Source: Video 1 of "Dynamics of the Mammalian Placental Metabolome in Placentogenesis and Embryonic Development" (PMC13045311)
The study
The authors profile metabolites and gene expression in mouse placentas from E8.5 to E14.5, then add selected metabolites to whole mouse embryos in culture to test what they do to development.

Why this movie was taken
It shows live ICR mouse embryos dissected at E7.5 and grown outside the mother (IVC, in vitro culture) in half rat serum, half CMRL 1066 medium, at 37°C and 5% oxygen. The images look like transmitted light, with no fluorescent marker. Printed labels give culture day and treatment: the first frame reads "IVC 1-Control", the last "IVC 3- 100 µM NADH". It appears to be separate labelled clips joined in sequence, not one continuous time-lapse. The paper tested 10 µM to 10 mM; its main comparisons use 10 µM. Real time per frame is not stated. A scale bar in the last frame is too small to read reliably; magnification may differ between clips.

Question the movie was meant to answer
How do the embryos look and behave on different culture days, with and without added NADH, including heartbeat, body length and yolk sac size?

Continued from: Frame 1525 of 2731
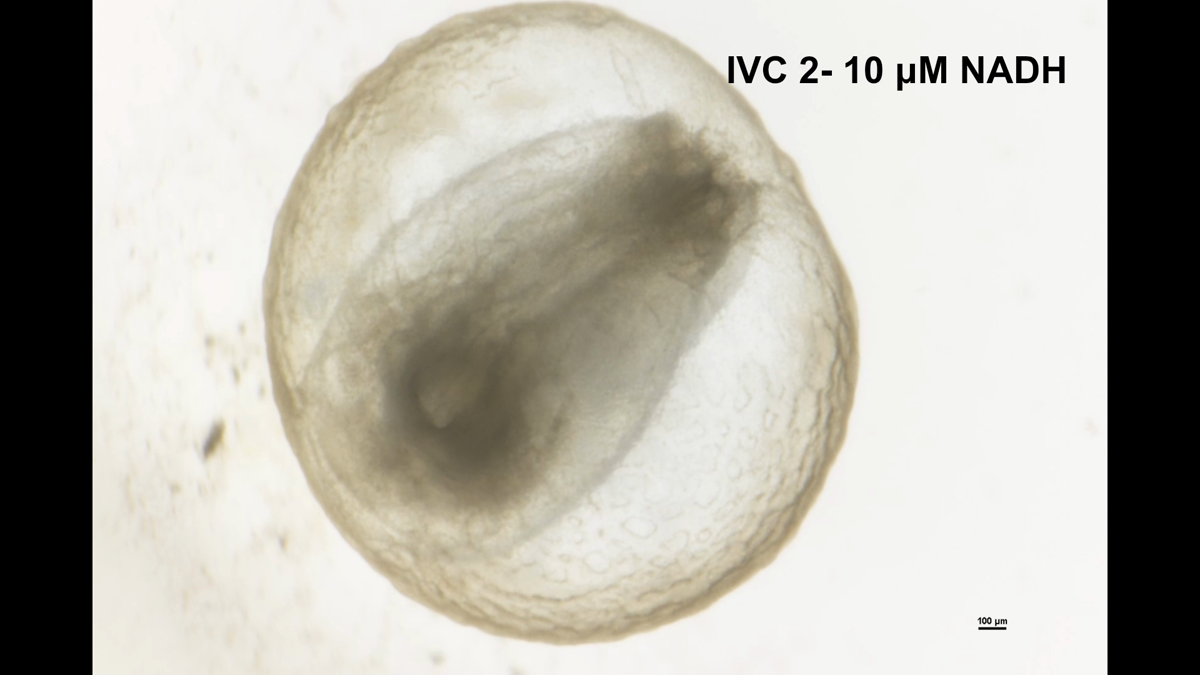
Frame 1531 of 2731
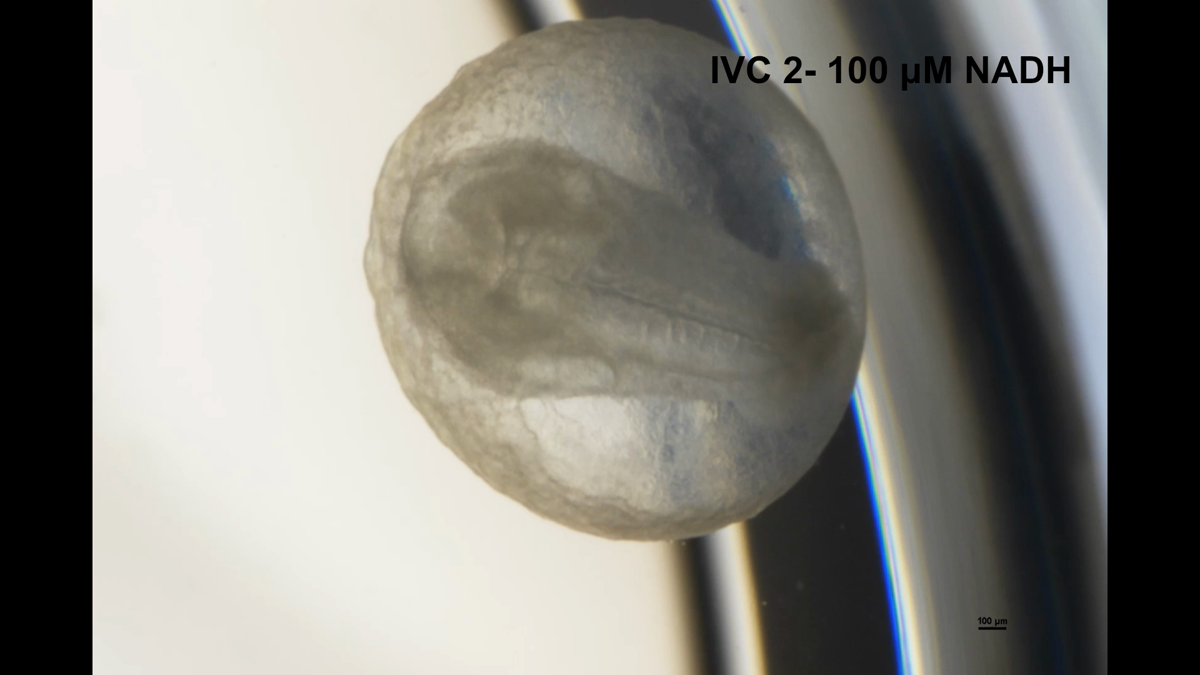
This third second-day conceptus, given 100 µM NADH, is a different individual, and it shows its body axis more clearly than the other two. A thin line runs along the trunk, probably the neural groove or the seam where the neural folds meet. Beside it lies a row of at least six narrow blocks, most likely somites. In other mouse work, neural tube closure begins at around this somite stage, but one frame cannot show whether these folds have fused. The broad end is probably the head, with paired lobes flanking paler tissue that could be open neural folds or include the heart. The dense far end is probably the tail with the allantois.

The yolk sac is intact and about 1.8 mm across, smaller than the other second-day examples, though a single embryo cannot establish a dose effect. No clear capillary mesh is visible, but the uneven lighting at the dish edge could hide one. Turning and heartbeat cannot be judged.

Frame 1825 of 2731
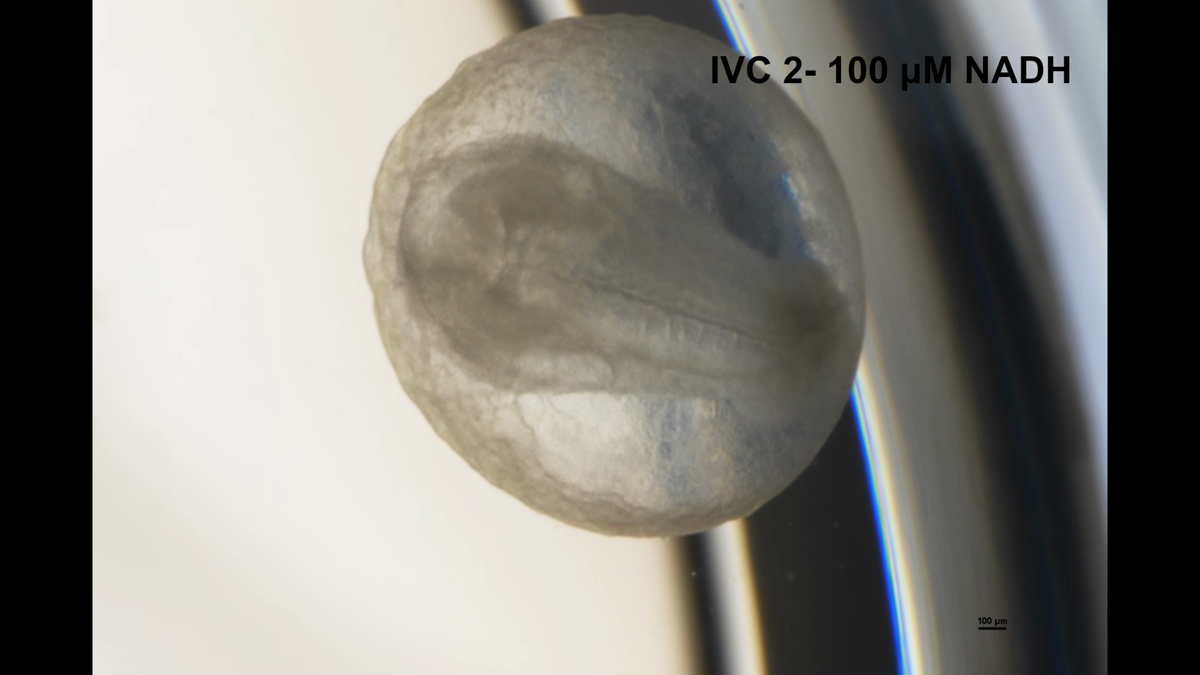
The 100 µM NADH embryo is beating as well. A contraction about every 26 movie frames, twelve or thirteen in this clip, rocks the whole embryo inside its amnion by a few micrometres up to about 14 µm, most strongly around the head end. This interval matches the second-day control's. The heart itself probably lies beneath or beside the head lobes, where the dense tissue hides it, so its position is inferred from the rhythm with which it shakes the embryo. A slow drift of the conceptus in the dish adds to this but does not explain a movement that repeats.

The head lobes, the paler tissue between them, the midline seam and the somite row keep the same arrangement. No new somite boundary appears. Since mouse embryos in other work add a somite pair roughly every two hours, this fits a short live recording rather than arrested development.

A thin, sinuous line crosses the clear part of the sac wall beside the trunk and stays in place. It could be an early vessel channel or a fold in the wall, and no blood cells can be seen moving along it.

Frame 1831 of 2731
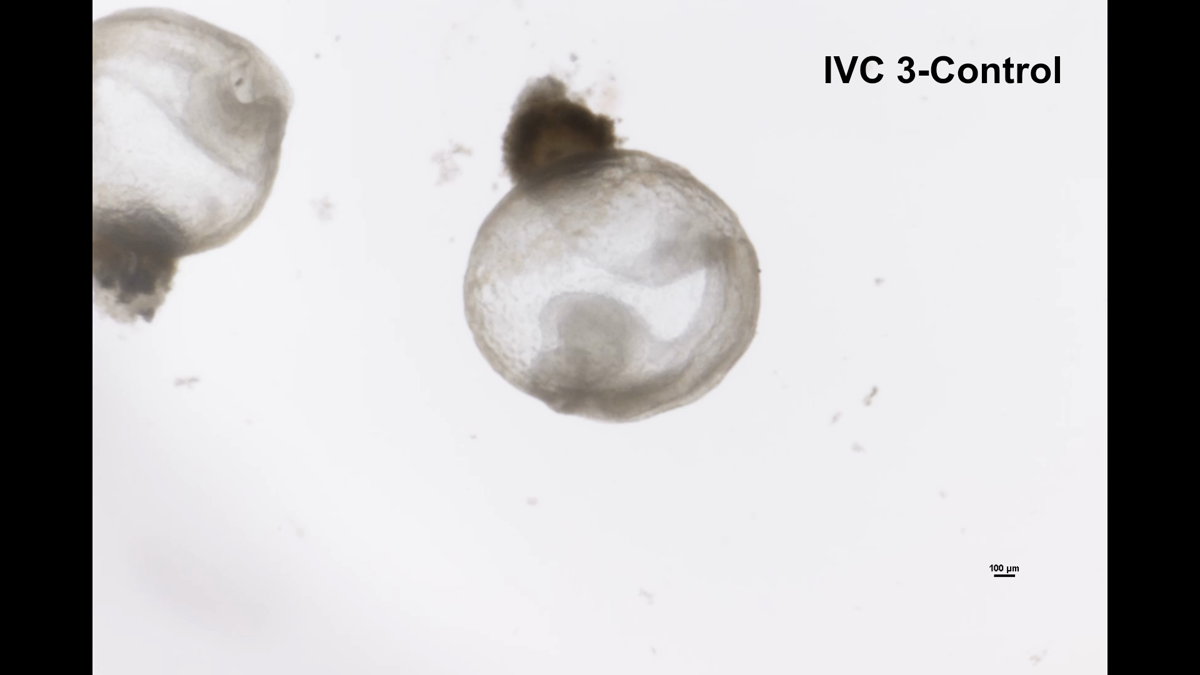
These are different embryos again. Two third-day controls are in view, one cut off by the field edge, and each still carries its ectoplacental cone as a dense, ragged cap on an intact yolk sac. In utero those trophoblast cells would invade the decidua and help build the placenta, but here they have no uterus to join.

The complete embryo curves along the inner sac wall, its concave side facing the cavity, with a rounded lobe at one end and a paler mass at the other. The lobe could be head folds or a swollen allantois. The open curve suggests that it has not turned, although mouse embryos in utero would normally have turned by the equivalent age. The sac wall is pebbled, perhaps by blood islands or capillaries, but shows no large vitelline trunks.

By its bar the sac spans only about 1.3–1.4 mm, less than the second-day control. This may reflect slow growth in culture, variation between embryos or a calibration difference. One frame cannot show beating.

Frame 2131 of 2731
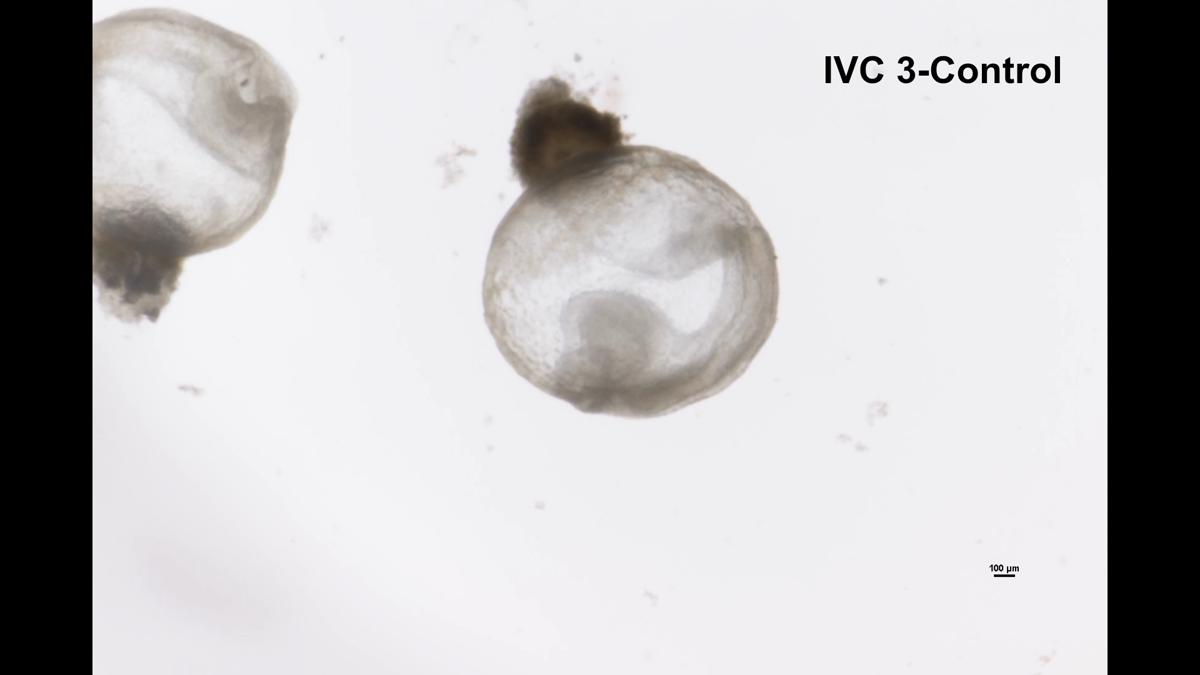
The third-day control is alive with a beating heart, although it shows no growth or turning here. Once the slow drift of the conceptus is set aside, a small movement remains at the base of the rounded lobe, against the sac wall. It repeats about nine times in this clip, roughly once every 32 movie frames, and dimples the sac wall beside it. No matching rhythm appears in the ectoplacental cone or the cut-off neighbour, whose head is largely out of view. The beat is weak compared with the second-day embryos.

The position of the heart also settles what the lobe is. A beating heart lies beneath the head in an unturned embryo, so the lobe is head folds rather than a swollen allantois. Its translucent rim appears to continue along the concave side of the trunk, as expected if neural epithelium lines the inner curve, though the amnion could contribute. The paler mass opposite would then be tail and allantois.

The conceptus also moves passively. The sac swings by roughly 90 µm while the ectoplacental cone shifts less than half as far, so the conceptus pivots slightly around its trophoblast cap.

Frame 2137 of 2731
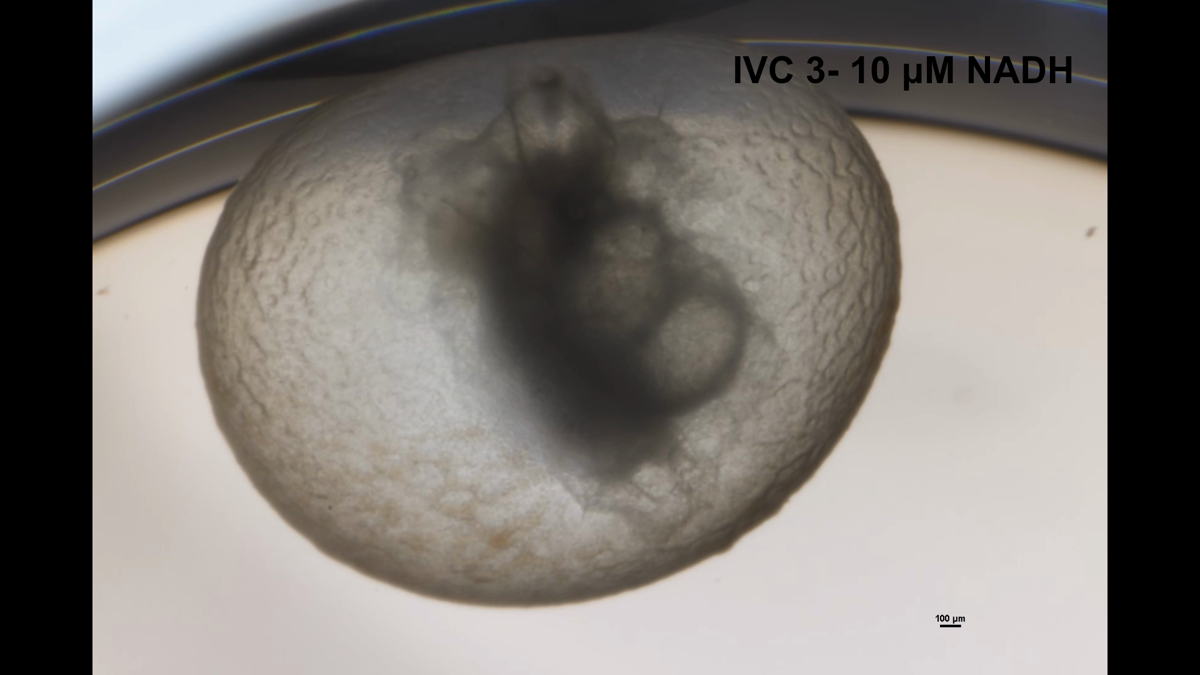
This third-day conceptus, given 10 µM NADH, is another individual, and its yolk sac has expanded far more than the control's. By its bar, the sac spans about 3.2–3.4 mm, against 1.3–1.4 mm, provided both bars are correctly calibrated. Such expansion probably combines wall growth with fluid moved inward by the visceral endoderm, so it need not mean a proportionately larger embryo. It fits a growth benefit from NADH, but one embryo per group cannot show that.

The sac wall is broken into pebbled, loop-like relief with brownish patches, probably capillary plexus and blood cells, although endodermal folding could contribute. No large vitelline trunks stand out, so vascular remodelling still seems limited.

The embryo is a thick, dense body with two rounded, translucent swellings along one side. These could be heart chambers, a fluid-filled pericardium, brain vesicles or a swollen allantois. Without a clear head-to-tail axis, turning cannot be judged, and heartbeat remains undemonstrated.

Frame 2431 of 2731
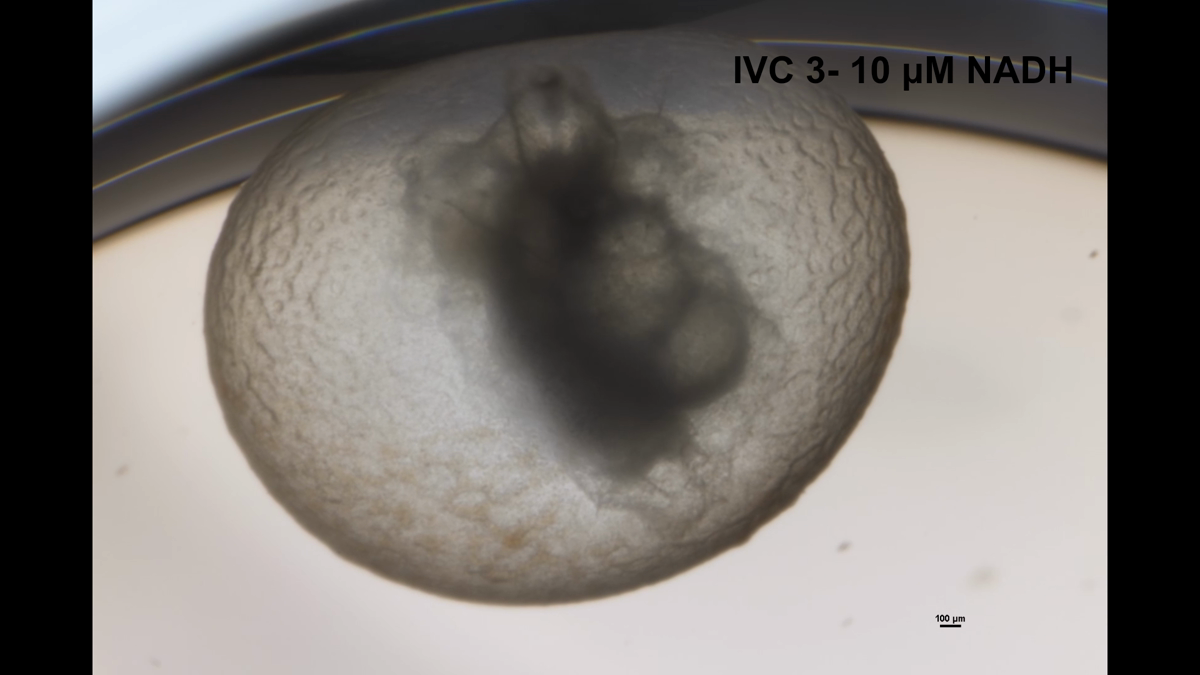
The heart of this 10 µM NADH conceptus is beating, and two of its chambers can be seen taking turns. The inner translucent swelling darkens and narrows first; the outer one is widest at that moment, then narrows and darkens while the inner one refills. This order suits an inflow chamber, probably the atrium, emptying into a ventricle, and it rules out the brain vesicle or swollen allantois I listed earlier. The outer chamber's pale area falls by roughly a fifth at a full contraction, while the nearby wall relief stays still.

The rhythm is irregular. The outer chamber stays partly narrowed for about 20 movie frames in the first contraction. After a long rest it beats in close pairs about ten frames apart, separated by pauses of around 60 frames, with a further beat at the end of the clip. The other embryos beat steadily. Cooling on the stage, faulty conduction between the chambers or a failing heart could each cause paired beats and pauses, and one embryo cannot link them to NADH.

The brownish patches in the sac wall only drift with it, so circulation is still not shown.

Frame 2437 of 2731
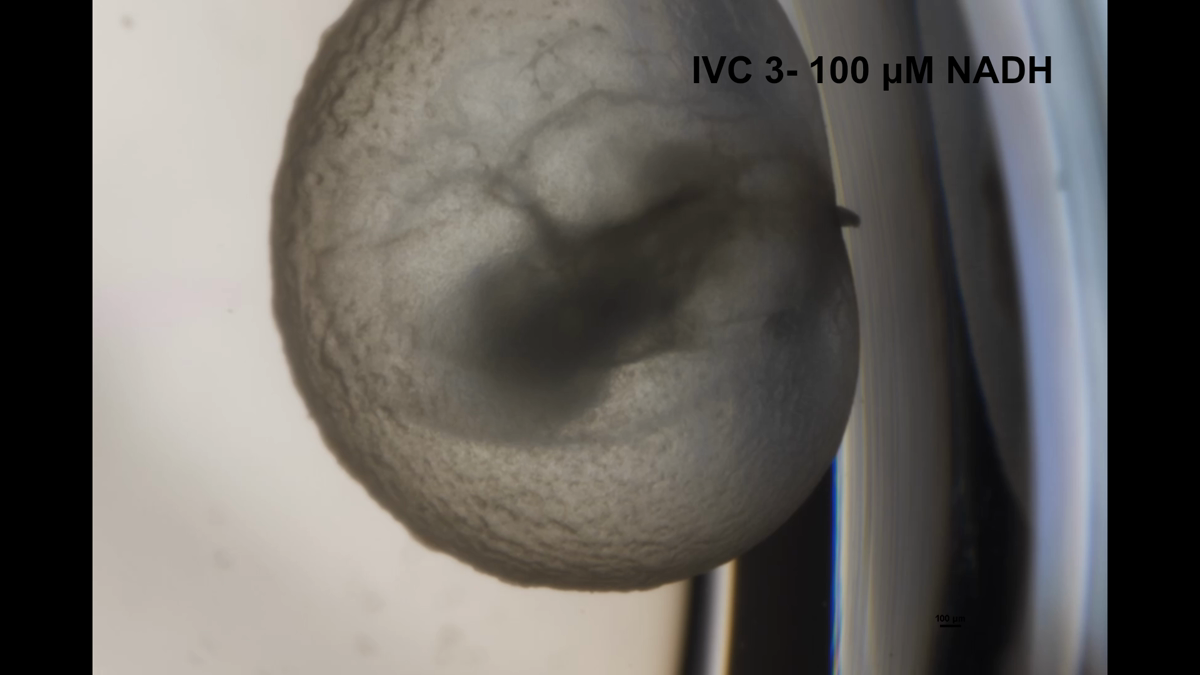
This third-day conceptus, cultured with 100 µM NADH, is another individual, and its yolk sac may have begun turning its capillary plexus into larger vessels. A dark, branching line leaves the embryo's dense body and forks across the sac wall, one branch arching widely and others tapering, much as a vitelline trunk would. In other mouse work, such trunks form when blood flow makes some capillaries widen and fuse while others regress, so a true trunk here would suggest a working heart. Folds in the sac wall or amnion could look similar, and no moving blood cells are visible.

The sac is about 2.8 mm wide by its bar, between the third-day control and the 10 µM example, but one embryo per group cannot establish a dose response. The embryo is thick and blurred beneath the wall, so head, heart and turning cannot be judged. The small dark spur at the sac edge may be remnant trophoblast or membrane. These few frames show no beat.

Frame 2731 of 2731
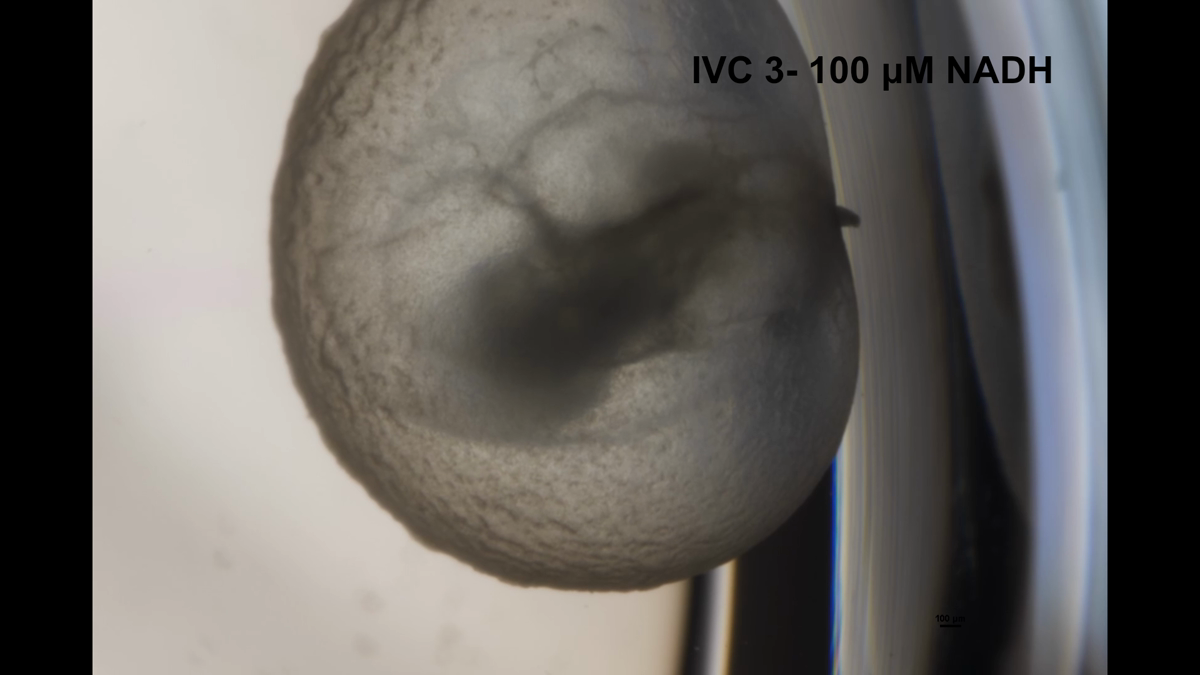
The 100 µM NADH conceptus has a steadily beating heart. Within the dense body, right where the forked line joins it, the tissue squeezes inward by about 20 µm and springs back about nine times, roughly once every 34 movie frames. Each contraction is brief and followed by a longer rest. The blurred margins of the body move slightly in step, while the sac wall farther away does not.

This strengthens the case that the line is a vitelline vessel. Its root is tugged with every beat, as expected of a vein entering the heart's inflow or an artery leaving nearby, and a fold would have to end at the heart by chance. The line keeps its course and apparent width, and no blood cells can be followed along it, so flow itself remains unproven. The embryo neither grows nor turns.

Across the clips, a heartbeat is visible in all nine. The three day-two embryos beat faster than those of day one, with or without NADH. The two NADH-treated third-day sacs are wider than the measured control, but with one embryo per group neither sac size nor rhythm can be tied to the treatment.

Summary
A mouse conceptus grown outside the uterus feeds through its yolk sac, whose blood islands and capillaries must join a beating heart to form a circulation. The movie joins nine clips of different individuals, so stages can be compared but development is not followed. Real time is not stated. A heartbeat is visible in every clip.

On culture day 1 (frames 1–913), control and NADH-treated embryos were unturned, with head folds, an amnion, a growing allantois and probable or clear somites. Each had a heart beating slowly beside the head, and brownish sac patches that were probably blood islands. On day 2 (919–1825), hearts beat faster. The control and 10 µM sacs carried probable capillary plexuses, while the 100 µM embryo showed a probable neural midline and somite row. On day 3 (1831–2731), the measured control still looked unturned, with a small sac and a weak but regular heartbeat. Both NADH sacs were much larger. At 10 µM two heart chambers contracted in turn but irregularly (2137–2431). At 100 µM a steady beat tugged the root of a probable vitelline vessel (2437–2731).

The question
The movie answers this for appearance, heartbeat and sac size, but not for cause. All three groups have intact sacs, with broadly similar embryos on day 1 (1, 613, 913). By the scale bars, day-2 sacs spanned about 2.1–2.2 mm (control), 2.1–2.3 mm (10 µM) and 1.8 mm (100 µM). Day-3 sacs spanned about 1.3–1.4, 3.2–3.4 and 2.8 mm (1831–2131, 2137, 2437–2731). This suggests, but with one measured embryo per group cannot prove, that NADH promotes sac expansion.

In control, 10 µM and 100 µM order, the heart contracted about once every 50, 37 and 43 movie frames on day 1, and every 27, 15 and 26 on day 2. On day 3 it did so every 32 frames, in irregular pairs with pauses of about 60, and every 34. If all clips play in real time at 30 frames per second, which is not stated, 50 frames would mean about 36 beats a minute and 27 about 67. In other work the earliest mouse heart rises from about 30 to 60 a minute (PMC5059139). Day-2 hearts were faster in every group. No consistent dose effect appears, and stage or stage temperature could explain the differences. Body length cannot be compared because the embryos are curved, obscured and differently oriented.

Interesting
First, the day-3 control keeps essentially a day-1 body plan, with head folds and an open curve (compare frames 1 and 2131), yet its heart beats. It is therefore delayed or arrested rather than dead, or an unrepresentative embryo or clip. I am fairly sure of the resemblance, not its cause. Following individual embryos daily and counting somites would test this.

Second, sac expansion may be partly uncoupled from circulation. The largest sac, at 10 µM, shows no clear trunk vessels and has the only irregular heart, whereas the 100 µM sac has a probable trunk vessel and a steady beat. In other mouse work, remodelling of the plexus depends on effective heart output and on red cells entering the flow (PMC4138559), so an uneven pump could leave the plexus unremodelled while visceral endoderm still moves fluid inward. Confidence is low, with one embryo each. Faster imaging at 37°C, tracking red cells and measuring cavity volume and embryo protein would separate these processes.

Third, the day-1 100 µM allantois appears to stop short of the chorion (913), whereas the control's appears to reach it. This could be a slight stage difference or altered chorioallantoic attachment, which matters for the placenta. Confidence is low, since projection could mislead. Sectioning somite-matched embryos and staining VCAM1 and α4 integrin would test it.

